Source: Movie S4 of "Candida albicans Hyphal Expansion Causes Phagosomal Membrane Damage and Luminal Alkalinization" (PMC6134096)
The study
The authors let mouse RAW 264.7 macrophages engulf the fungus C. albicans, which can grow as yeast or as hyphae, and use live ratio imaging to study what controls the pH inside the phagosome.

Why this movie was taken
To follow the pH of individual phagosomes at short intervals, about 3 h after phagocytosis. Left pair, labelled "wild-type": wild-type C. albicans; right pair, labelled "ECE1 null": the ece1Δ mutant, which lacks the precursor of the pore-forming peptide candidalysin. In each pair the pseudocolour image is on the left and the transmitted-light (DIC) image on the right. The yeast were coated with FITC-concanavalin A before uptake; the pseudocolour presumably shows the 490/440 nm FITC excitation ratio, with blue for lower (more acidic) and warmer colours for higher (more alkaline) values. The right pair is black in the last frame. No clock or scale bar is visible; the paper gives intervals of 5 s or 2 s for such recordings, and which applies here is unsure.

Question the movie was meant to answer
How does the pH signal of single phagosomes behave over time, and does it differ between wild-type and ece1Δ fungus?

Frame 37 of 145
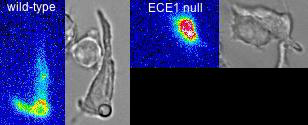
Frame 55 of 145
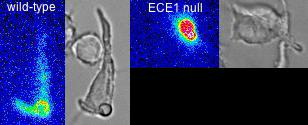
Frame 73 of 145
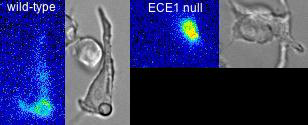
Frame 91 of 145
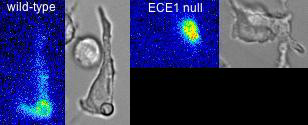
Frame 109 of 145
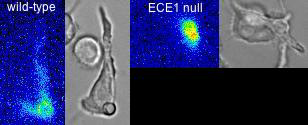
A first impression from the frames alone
PH-responsive label lies where the pre-coated yeast wall is not, and it swings with the yeast. Seen: at each rise the FITC signal appears at the mother yeast, up the long taper and along a side arm at the macrophage base, giving an L shape. It returns to the same places each time. Known: the yeast was coated before uptake, so wall grown later as hypha should carry little label, and the arm does not follow the visible hyphal axis. Inference: some FITC-concanavalin A may have been shed into the lumen or moved to mannose-rich glycoproteins of the phagosome membrane or its tubules. The arm could then be a tubular extension of the same lumen, or separate endolysosomes losing acid at the same time. The second case would make the swing a cell-wide event instead of one torn phagosome.

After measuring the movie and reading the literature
Alkaline flash spreads along one fungal phagosome
In one filmed macrophage, when the compartment holding a fungus briefly lost its acidity, the glow rose around the original yeast and a side arm together, and in four of five flashes it reached the sleeve around the filament later the farther away it was, which suggests (but does not prove) one connected space.

What cannot be tested comes first. The movie has no membrane or lysosome marker, and no other movie contains a scoreable hyphal flash. Connection of the parts, the leak site and the carrier of the dye are inference from one cell.

The observation stands. Yeast coated before uptake should glow only on the original wall, yet the signal forms an L: mother yeast, a side arm along the macrophage base, and a taper up the hypha. It is faintly there at acidic baseline and brightens in five clear flashes. It is not glare: at equal distance it is strong toward arm and taper and near background opposite. The arm lies on a straight, parallel-edged body in DIC, so it may be a short second germ tube, contrary to the first reader's remark that it follows no visible hyphal axis. The DIC edges disappear at a jump at frame 114, so this is open.

Timing is the informative part. Near arm and yeast rise within 0.2 frame in five of five flashes. The taper rises later with distance in four of five; the fifth shows no lag. Lag is unchanged under other colour scales in the first four. Yeast and mid taper fall together in five of five, but the near arm falls 0.6-0.9 frame earlier than the yeast in four of five, which counts against a perfectly mixed lumen and leaves some room for a separate compartment or coated body. After frame 113 the taper is too faint to time.

I favour one connected, imperfectly mixed lumen with entry near the yeast/arm end (about 65%). A lumen dye in Movie S1 outlines another yeast and hypha as one sleeve. The cell-wide lysosome reading fits the ordered rise poorly, and in Fig. 6A one labelled body stays nearly constant beside a flashing one; yet unlabelled lysosomes could not be seen. Shed lectin, rebinding to new wall and membrane transfer all remain possible.

The source paper reports the flashes and shows a glowing tail in Fig. 6A; I found no regional timing or comment on off-yeast label in the passages read or in Figs. 1, 3-6, S2, S3. Nearest is PMC9680789, with standing proton gradients around spiky particles. What is left as new is a repeated, ordered rise along a living hyphal phagosome, in one cell.

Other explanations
1. Out-of-focus light from the yeast (about 3%). For: wide-field optics. Against: strong angular asymmetry; taper lag in 4 of 5 flashes; arm falls before yeast in 4 of 5.
2. Separate endolysosomes losing acid together, a cell-wide event (about 12%). For: arm and yeast rise together but the arm falls earlier, as a distinct compartment might. Against: ordered rise along the taper; Fig. 6A has a second labelled body that stays nearly constant (1 case; same macrophage not certain). Unlabelled lysosomes would be invisible.
3. A second coated fungal body under the arm (about 12%). For: arm nearly as bright as yeast, earlier fall. Against: DIC shows one round yeast and an elongated body; five of five synchronous rises need a shared lumen anyway.
4. Dye movement instead of pH change (about 5%). For: the panel looks like brightness, not a pure ratio (inference). Against: label is already in arm and taper at baseline, the yeast brightens too, all returns within about 5 frames.
5. Focus or lamp change (about 3%). For: DIC steps slightly raised at 68 and 87. Against: flat background, region-specific timing, no step at 35, 51 or 104.

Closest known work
Nearest: PMC9680789 (opened). Same: local rupture plus a tight lumen limits proton spread along an elongated phagosome. Differs: standing gradients round inert spiky particles, neutral at the tips, imaged at 30-120 min. Left as new: a brief, repeated, ordered rise along a live hyphal phagosome, in one cell.
PMC6134096 (source, opened): the same flashes, no regional timing found.
PMC5897098 (opened): tubular phagosomes round hyphae; no such pH timing in passages read.
PMC7713255 (opened): lysosome insertion keeps the phagosome intact.
PMC10581180 (opened): Cx43 and hyphal folding.
PMC7829662, PMC6199499 (opened): review and commentary, no regional timing in passages read.
Search listings only: PMC2796722, PMC11482207, PMC8755444. The 2020 Cell Host Microbe lysosome-fusion paper was not available.

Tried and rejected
Halo from the yeast. Colour-scale artefact: lag unchanged under three scales and the raw green channel in flashes 1-4. Arm leads yeast: not kept, scale-dependent. Fully simultaneous fall: narrowed to yeast and mid taper, because the arm falls earlier in 4 of 5. Progressive shortening of the delay: dropped. Late flashes after 113 and the ece1-null half: cannot be timed. Uppermost taper (t4, t5) too faint. Conversion to pH or speed: no calibration, scale bar or certain interval. First resampling run crashed after two flashes and was repeated.

